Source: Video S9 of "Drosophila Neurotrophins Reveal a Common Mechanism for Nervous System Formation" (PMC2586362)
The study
Neurotrophins are secreted proteins that regulate neuronal survival and connectivity in vertebrates. The authors ask whether related fly proteins, DNT1, DNT2 (Spz5) and Spätzle (Spz), have comparable roles, mainly by removing or adding them in embryos and examining cell death and motor axons. They also film the movement of adult mutants.

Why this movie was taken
It belongs to a set of films of adult locomotion (Videos S1 to S9, with a wild-type fly in Video S1). The fly is a homozygous spz2/spz2 mutant adult, filmed with a Motic camera on a Leica MZ8 microscope. The test described is climbing over the rim of a Petri dish and walking along it; it is unsure whether the rim is in view in this film. Single panel, ordinary light, no fluorescent markers. The frames show one fly on a pale background, with dark and fainter shadow-like shapes beside it. No clock, labels or scale bar are seen; frame interval and scale are not stated. Many of the 745 frames are repeats (about 330 distinct).

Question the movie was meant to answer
How does an adult fly homozygous for spz2 move?

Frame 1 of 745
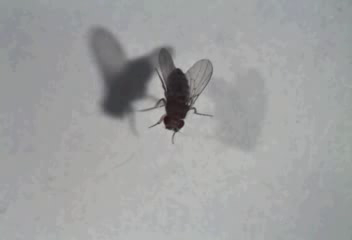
The system is the adult fly's walking machinery. Brain commands descend to the ventral nerve cord in the thorax, where local circuits and motor neurons drive the muscles of six jointed legs, while sensory neurons in the legs report joint position and load. In normal flies, walking often uses an alternating tripod: three legs support the body while the other three swing.

This fly is homozygous for spz2, an allele of spätzle. In other work this allele is a point mutation in the pro-domain of Spz, thought to hinder secretion, and only about 7% of homozygotes survive to adulthood; restoring active Spz, or active Toll, in neurons rescues them (PMC3790821). So this adult is probably one of few escapers. Spz is a secreted, cystine-knot ligand of Toll; here the question is whether it also helps build or maintain neural circuits. Miswired or missing neurons could impair coordination, but one escaper's gait cannot by itself separate a neural fault from muscle weakness or poor general health.

The fly is upright and appears to be supporting itself, with legs spread to both sides and one foreleg reaching ahead of the head. The wings are fully expanded but held apart from the abdomen rather than folded over it, as is usual at rest. That may reflect altered wing control, or just a passing posture or handling. A single frame cannot show whether it is walking or standing.

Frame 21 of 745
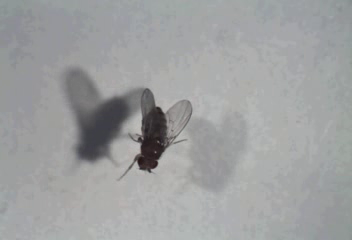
The mutant's leg circuits can drive forward walking: the fly advances head-first by somewhat less than a body length, which settles that it is not merely standing. From about the middle of the interval, the middle leg on its left keeps its tip near one spot while the thorax passes it, so the leg comes to point backward. That is stance, when the muscles push the body over a planted foot. Meanwhile the right foreleg reaches twice: it goes from folded near the head to stretched forward, folds again as the head catches up, then stretches to a point farther ahead, a repeated swing or reach.

Progress is uneven. The body tilts twice, before and after a brief level pause; each time the right wing turns edge-on and legs show on that side, and it then levels. Repeated frames may exaggerate the pauses. Two tilts within one short advance make a single stumble less likely, but each could still be an ordinary adjustment while stepping or turning, and sampling is too coarse to judge tripod coordination. The wings stay spread throughout, making a momentary posture less likely, but the cause is unknown.

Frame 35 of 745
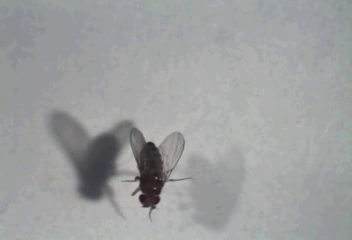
The leg circuits keep the mutant walking, now with a sign of left-right alternation. The fly advances a little over half a body length in uneven steps. At first it rolls almost in place, then moves forward while tilted, swings its heading slightly, and levels as it advances again.

The right foreleg stays stretched ahead and its tip travels forward with the head, so it is not simply a planted support during that advance. It then folds beside the head, and by the end a thin process, probably the left foreleg, reaches ahead instead. Such a switch would fit motor commands alternating across the midline, but one exchange does not establish a gait.

The roll exposes the right middle and hind legs and turns the right wing edge-on, suggesting the right side rises. Because a similar tilt occurred earlier, a single stumble is less likely. Uneven support, turning or postural instability remain possible. The fly recovers its level stance with both middle legs spread, so postural control is at least partly working.

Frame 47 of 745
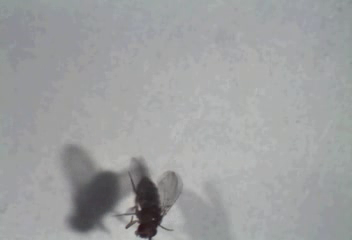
The mutant's leg circuits now show complete step phases, strengthening the case for left-right alternation. The thin process ahead of the head keeps its tip in place as the head approaches, so it is probably the left foreleg in stance; meanwhile the right foreleg swings from folded to stretched. The right foreleg then seems to plant, folding as the body surges past its tip, which is the largest gain in an advance of about half a body length.

Both middle legs stay planted while the right foreleg reaches, then both have moved forward by the next distinct view. That does not look like a strict tripod, but normal flies walking slowly also use other gaits, and sampling could merge successive swings.

The surge coincides with a fourth roll that turns the right wing edge-on. Recurrence during stepping suggests uneven support or weak postural stabilisation, although turning remains possible. Levelling is only partial as the fly nears the edge of view.

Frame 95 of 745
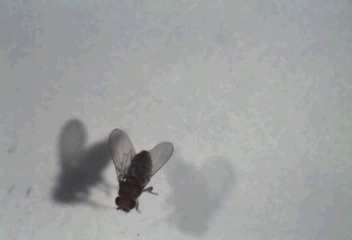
The mutant's legs keep moving the body, but less of this becomes steady progress. The fly stays rolled with its right wing edge-on while its right hind foot holds one spot. Over that foot the body shifts slightly forward, then back; it then lurches forward with its heading swung left, rolls deeply again and swings back right, with the hind foot seen at nearly the same spot. So the leg grips and bears on the ground while the body rocks and pivots about it. This could be a failed push, a pause with weight shifting, or posture adjustments around a turn.

The fly then advances until its head leaves view, levels with both wings evenly spread, and rolls again. When the whole fly returns, new ground specks accompany it, so the dish or camera was probably moved; this is not evidence of backward walking. Its heading has swung to its right, and legs now show on its left side while the right wing lies broad.

The tilt is thus neither fixed nor always to one side, which weakens a permanent one-sided leg defect and fits fluctuating support or turning. The wings remain apart throughout.

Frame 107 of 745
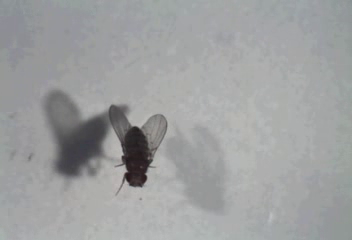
The mutant recovers a level stance and then steps mostly with its forelegs, so limb movement and body progress are partly uncoupled. It turns back toward its left, the roll disappears and both middle legs show spread on either side of the thorax. This recovery argues again that postural control is impaired only intermittently, if at all.

The left foreleg then reaches ahead of the head, bends and shortens, and by the end the right foreleg stretches forward instead. A thin process behind the abdomen, probably the right hind leg, is visible briefly and then gone. Both middle feet stay nearly fixed relative to ground specks, serving as supports.

Those specks shift too, so the fly's apparent retreat is movement of the dish or camera; against them it gains only about a fifth of a body length, mostly while levelling. The foreleg exchange supports intact left-right alternation, but its low yield could reflect weak propulsion, hesitation or probing of the surface.

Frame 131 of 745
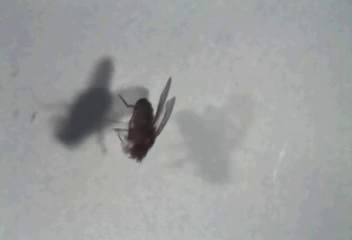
The mutant's level stance gives way to the deepest roll so far, so the recovery just described did not last. While level, the fly changes which foreleg extends ahead of the head. It then tips, partly levels and tips again, each change occurring between sampled views; it holds one tilt briefly before rolling nearly onto its left side. The right flank and legs are now exposed, the left middle leg has gone from view, and both wings stand edge-on to the left of the body.

The right hind foot stays almost fixed against ground specks from the first tilt onward, while the body gains roughly a fifth of its length. That leg is therefore probably in stance, bracing or pushing as the body rolls over weaker support on the left. Failed left-side support, with motor, sensory or muscular causes, would explain this, but so would deliberate turning or stepping onto a sloping surface. Whether it has actually fallen is unclear.

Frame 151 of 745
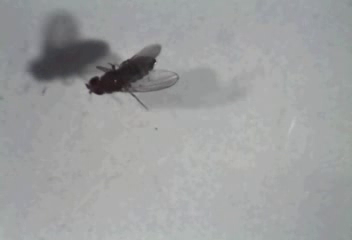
The mutant rights itself and makes a sharp turn to its right, so the deep roll was not a lasting fall. At first the body barely changes. The right front and middle legs then reach outward and reposition, and the heading swings by roughly 60 degrees between two sampled views. The right hind foot shifts by only a fraction of a body length against ground specks, so it probably acts as a near pivot on the inside of the turn.

After the turn a left leg is again braced out to the side, opposite the right legs. The fly then levels until both wings lie broad and still apart, and that left foot shifts backward with the final levelling.

In normal flies, turns come from different stepping on the two sides. This sequence makes turning a stronger explanation for the last roll, though the fly could have lost balance first. Sensing of tilt and load, and the muscles that correct it, work well enough for recovery.

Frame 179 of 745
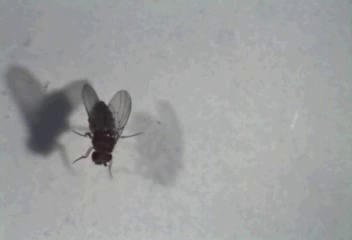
The mutant's leg circuits now steer the opposite way and keep it advancing, so turning is available to both sides. The left foreleg reaches ahead first while the body swings slowly. The heading then jumps left between two sampled views, pauses and swings again, for a total of roughly 70 degrees with nearly a body length of forward progress against ground specks.

After the main swing, the left middle foot barely moves as the body advances past it, so it is probably in stance on the inside of the turn. The right fore- and middle feet meanwhile step forward. Such unequal stepping fits the way normal flies steer.

The body rolls left at the main swing, exposing the right legs and turning the right wing edge-on, then levels with both middle legs spread. This strengthens the link between rolling and turning, though weak stabilisation could exaggerate the tilt. Recovery again argues against a fixed one-sided leg defect; the wings remain apart.

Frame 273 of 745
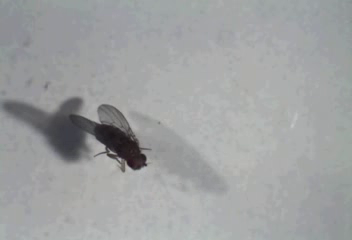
The mutant's leg circuits steer right, waver, then reverse left in steps, with little forward progress: net gain is roughly a third of a body length against ground specks. The heading first swings about 30 degrees right while a left foot, probably the foreleg's, stays almost in place, which fits stance, then swings back. In a second, smaller right swing the fly rolls left until the underside of its abdomen and the right legs show. It levels with both wings broad, then turns left, first with a left leg planted out to the side, for a total of roughly 60 degrees from its starting heading before easing part of the way back.

Afterward the right hind foot, or possibly the middle one, holds its spot while the front of the body shifts forward and slightly back. The right foreleg keeps changing posture most, blurring at times, so it moves quickly; another right leg ahead of the anchor shifts too, and the left foreleg reaches past the head once. Stepping, probing or grooming could explain this. The right wing broadens again as the fly partly levels.

A left roll now accompanies turns in both directions, so steering alone explains it less well than I suggested. Weaker left-side support regains weight, though the planted left leg, the earlier opposite tilt and repeated recovery still argue against a fixed defect.

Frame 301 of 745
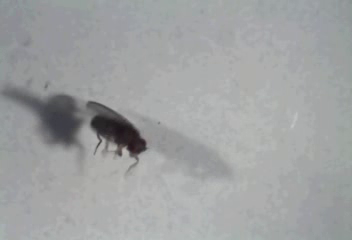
The mutant's legs keep reposturing its body with almost no forward travel. It rolls left, levels, and rolls left again, then swings its heading about 30 degrees left and tips further, so that the final view shows it largely from its right flank.

A right middle or hind foot is back at nearly the same spot against ground specks in all but one view, so it probably anchors the body for most of the interval. A left foot also stays almost fixed through the first two rolls, then goes from view. Complete loss of left-side contact therefore does not explain those early tilts; weak extension of the left legs, excess push from the right or a deliberate weight shift still could.

The early rolls come with slight right turns and the last follows the left swing, again separating tilt from turn direction. The right foreleg finally reaches outward, perhaps searching for support. Righting between rolls shows that correction works but does not hold.

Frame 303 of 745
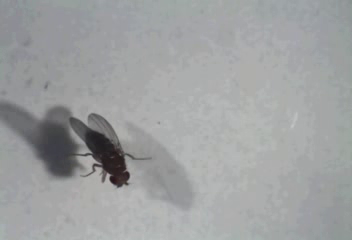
The mutant rights itself between these two views, from a posture showing mainly its right flank to one with its back uppermost and both wings broad. Its heading swings about 25–30 degrees right. Against unmoved ground specks, the thorax shifts by roughly 40% of a body length, mostly toward its right; the head travels much farther than the abdomen tip, so the front swings around the rear rather than the fly walking straight ahead.

A left leg, probably the middle one, is extended again opposite two splayed right legs, while the right foreleg goes from reaching outward to folded near the head. Extending the left leg probably restores a wide base, arguing against lasting loss of left-leg control. The right hind foot, a likely anchor earlier, does not hold its former spot.

Such an abrupt change could be a corrective step driven by load and joint-position feedback, a slip, or a small hop; the transition itself is not shown.

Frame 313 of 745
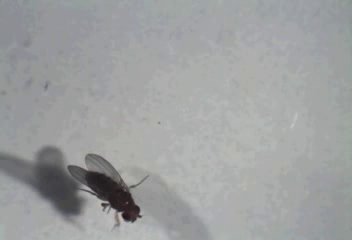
The mutant's legs turn the recovered stance into travel: after a brief hold with the feet almost in place, the fly gains about two-thirds of a body length against unmoved ground specks. The first surge carries it obliquely toward its right as the right middle foot steps outward. It then rolls left, with the right wing edge-on and right legs exposed, swings about 10–15 degrees left, and levels while advancing again.

During that last advance, the left foot, probably the middle one, stays fixed and the leg comes to point backward, which fits stance. A right foot, probably the hind one, barely shifts, while a right middle or foreleg is drawn up near the body, perhaps in swing. Push from planted legs on both sides thus accompanies both propulsion and levelling.

Because the left foot remains extended through the roll, lost left-side contact is again an unlikely cause. Unlike the earlier rolls, this one fits within productive stepping and costs little progress, so it could be part of an ordinary turn.

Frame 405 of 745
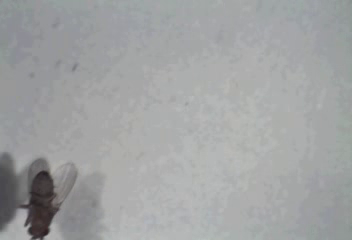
The mutant topples to its right and ends on its back, where its legs move without moving the body. It first rolls left again with its right legs drawn together beneath it and gains a little ground. Its body and legs then blur as its heading swings back right, and it is next seen lying on its right flank: the left legs stick out into the air and both wings lie to the other side of the abdomen. From there it flips onto its back in one more move, shifting over a body length toward its right. The ground specks stay put, so this is real displacement, too abrupt and sideways for walking; a tumble, a slip or a failed hop would fit. Because the fall goes right just after a left roll, an overshooting correction is a plausible cause, but that is a guess.

Once down, the whole fly holds its place for most of the interval. The legs fold and shift across the base of the abdomen, whose underside faces us, while both wings lie broad beneath it. The abdomen tip stays fixed as the legs change posture, as expected when feet have no ground to push on. The late shift of the whole fly matches the specks, so it is dish or camera movement.

Leg motor output therefore persists. Normal flies right themselves with leg and wing movements; no righting is seen yet. The earlier rolls may reflect real instability after all, though a single fall could be incidental.

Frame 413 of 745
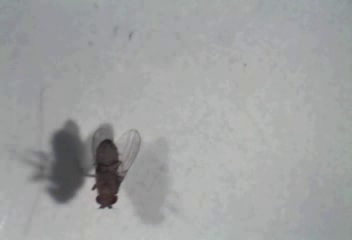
The mutant stays down, probably still on its back, and its legs keep changing posture without righting it. The large shift of fly and ground specks together is dish or camera movement. Relative to the specks the body moves by only about a tenth of its length and turns slightly, less than a walking step would give.

The legs folded over the base of the abdomen bend a little differently from view to view, and one leg stays stuck out to the side, so there is some motor output but no vigorous flailing. The wings stay spread in nearly the same position and do not appear to push.

The shadows, now fully in view, support the overturned posture: in each of the two cast to opposite sides, the legs lie beyond the body, away from the fly, as expected if they point up from it. The lack of righting could reflect a pause, weakness or poor coordination; this interval is too short to separate them.

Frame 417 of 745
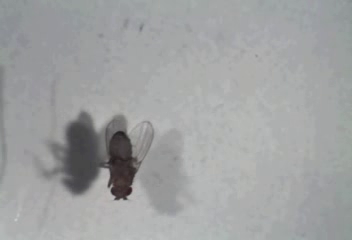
The mutant's leg motor circuits drive a larger movement while it lies on its back: the legs draw in toward the body, then extend and spread again. The cast shadow shows this best, because legs pointing up at us are foreshortened in the direct view. The leg shadows shorten and bunch, then lengthen into separate, bent limbs. In the direct view, the leg sticking out to one side curves, and then two legs protrude together there.

Flexor and extensor muscles of some legs therefore probably both still work, and last interval's apparent lack of flailing may partly reflect the viewing angle. The whole fly shifts almost with the ground marks, so the limbs are moving in air without levering the body.

The wings stay spread and do not visibly push. This could be the start of a righting attempt, but one flex-and-extend sequence cannot show whether leg coordination or strength is normal.

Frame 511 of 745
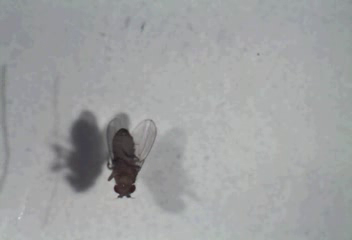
The mutant's leg circuits keep producing flexion and extension while the fly lies on its back, but the legs gain no leverage and it does not right itself. One leg, probably the left middle, sticks out bent, reaches far to the side, folds in, projects again and ends curled in a hook beside the thorax. Other legs fold over the base of the abdomen or shift across it, and a foreleg briefly extends with a blurred tip, suggesting a quick movement. The leg shadows lengthen and shorten to match.

Repeated reaching makes paralysis or a simple pause unlikely. Several leg muscles evidently work, yet the body holds its place and heading against the ground marks. Even the longest reach does not tip it, probably because the foot finds no grip. The wings remain spread and do not push.

Sustained failure fits poor coordination of legs and wings, weak force or a slippery surface; sampling is too coarse to judge rhythm between legs.

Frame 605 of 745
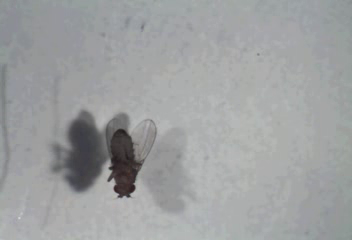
The mutant's left middle leg, as I read it, makes a series of separate reaches, and the fly remains on its back. The leg starts curled in a hook beside the thorax and gives one short reach, then stays mostly folded or hooked. It then shoots out almost straight to the side and is folded again by the next distinct view; two more long reaches follow, with bent or folded postures between, and the last bends as it comes in. Its shadow lengthens and shortens with these, so this is real extension, not a change of viewing angle. Extensor and flexor muscles are therefore being driven alternately and briskly relative to the sampling, and this leg is not simply slow or weakly excited.

Other legs cross the base of the abdomen during the reaches and rearrange by the end. The foreleg beside the head also lifts several times, once with a blurred tip. Activity is thus spread over several legs, though the long sideways strokes come from one and look more like repeated searching than vigorous flailing of all legs together.

The head stays in place and the abdomen swings only a few degrees at most toward the reaching side, so little force reaches the ground. With the wings still spread and motionless, weak force, poor coordination and lack of grip all remain possible.

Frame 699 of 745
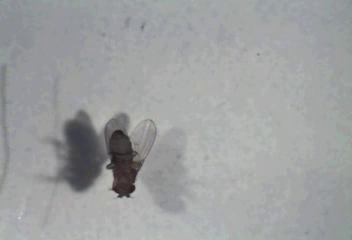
The mutant's leg circuits keep cycling the left middle leg, and a foreleg cycles too, but the fly is still on its back. The middle leg reaches out and folds repeatedly: soon after the start, twice more in the next part, in a longer-held reach near the middle and another after it, and in one last long stroke just before the end, after which it curls into a hook beside the thorax. Repeated extension and flexion of this one leg suggests ongoing drive to opposing muscles, though the intervals are uneven and sampling is too coarse to establish a rhythm.

The foreleg beside the head lifts and blurs in several short bouts from about the first third on, each time returning. In the last view it leaves that position and a long leg shadow appears near the head; it has probably extended upward, partly covering one eye, though a turn of the head could contribute. Legs also cross the base of the abdomen again, so reaching confined to one leg now fits less well.

The abdomen tip swings only slightly toward the left, and the wings stay spread without visibly pushing. More legs moving has not produced leverage, consistent with poor grip, weak force or ineffective coordination.

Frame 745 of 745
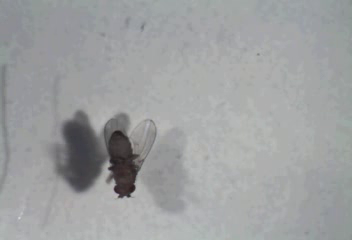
The mutant's leg circuits stay active to the end, but the fly never rights itself. The foreleg that had probably extended upward is back beside the head by the next view and both eyes show again, so it reversed its movement; at the very end its tip is blurred, suggesting quick motion. For the first part leg activity centres on the abdomen: legs, probably the hind pair, bend back across it and draw in to its base, while the left middle leg unhooks and stays gathered at the thorax. Late in the interval a leg on the right stretches back beside the abdomen over the wing, and the left middle leg resumes its sideways reaches, three times, folding between. The leg shadows lengthen and bunch. These strokes could be righting attempts or grooming; the body holds its place and the wings stay spread without pushing.

This fly could therefore walk, turn and recover from rolls, but in this film it does not recover from being overturned. Gross motor output persists, making poor coordination, weak force or lack of grip likelier than paralysis. One fly cannot assign the failure to spz2 or to neurons.

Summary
The adult fly's nerve cord and motor neurons drive six legs, with load and joint-position feedback expected from other work to adjust each step. This *spz2* homozygote, probably one of the few that survive to adulthood (about 7% in other work, PMC3790821), walked forward early (frames 1–47), with forelegs alternating and some middle and hind feet held in stance. Progress was uneven, interrupted by four body rolls and then by rocking over one hind foot. By frame 107 it stood level and exchanged forelegs with little advance. It rolled deeply by frame 131, recovered, and turned sharply right (by 151), then left (by 179). Between frames 179 and 301 it rolled, turned and reposed its legs with little forward travel; frame 301 shows it largely from its right flank. It righted itself by 303 and walked again by 313.

Between frames 315 and 329 it toppled: a left roll gave way to a swing right, it lay on its right flank (323–325), then flipped onto its back over a body length toward its right. From then until frame 745 its legs flexed and extended, including many brief reaches of the left middle leg and lifts of a foreleg, but it never righted itself. The frame interval is unknown, so durations cannot be given.

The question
The movie answers this partly. This *spz2* homozygote can walk, steer both ways and recover from rolls (frames 21–47, 151–179, 303–313), so it is neither paralysed nor unable to coordinate its legs. Its walking is unsteady, with repeated tilting and little net progress at times (frames 53–73, 131, 179–301), and it ends in a fall (frames 315–329). Overturned, it stays on its back with moving legs (frames 329–745), which suggests ineffective righting.

Rim climbing cannot be judged, because no climb is seen. The wild-type fly of Video S1 crosses the whole view along a dish rim without tipping over, but on a different surface, so it is not a matched control. Walking speed and tripod coordination cannot be measured without timing, scale and finer sampling. One fly cannot link these faults to *spz2* or to neurons, and general ill health of an escaper remains possible.

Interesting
1. The wings stay apart, upright or overturned. This could reflect altered wing-hinge muscles, their motor neurons, or handling. The posture is clear; its cause is not. Score wing angle blind in many mutants, controls and *spz* rescue flies, and examine hinge muscles and their innervation.

2. Most rolls go to the left, in turns both ways, yet the fall goes to the right straight after a left roll. Weak left support, excess right push or altered load sensing could explain the bias, and an overshooting correction the fall. I am moderately sure of the bias in this fly, but not that it is a mutant trait. High-speed side views with foot-contact tracking in many flies would test it.

3. While overturned, the left middle leg makes repeated, brief sideways reaches, other legs move in bouts, and the wings do not visibly push. Drive to this leg is not lacking, so righting coordination could be faulty, or the floor too slippery. I am fairly sure of the uneven activity, unsure of its cause. Time righting on smooth and rough floors, and compare neuron- with muscle-specific *spz* knockdown.

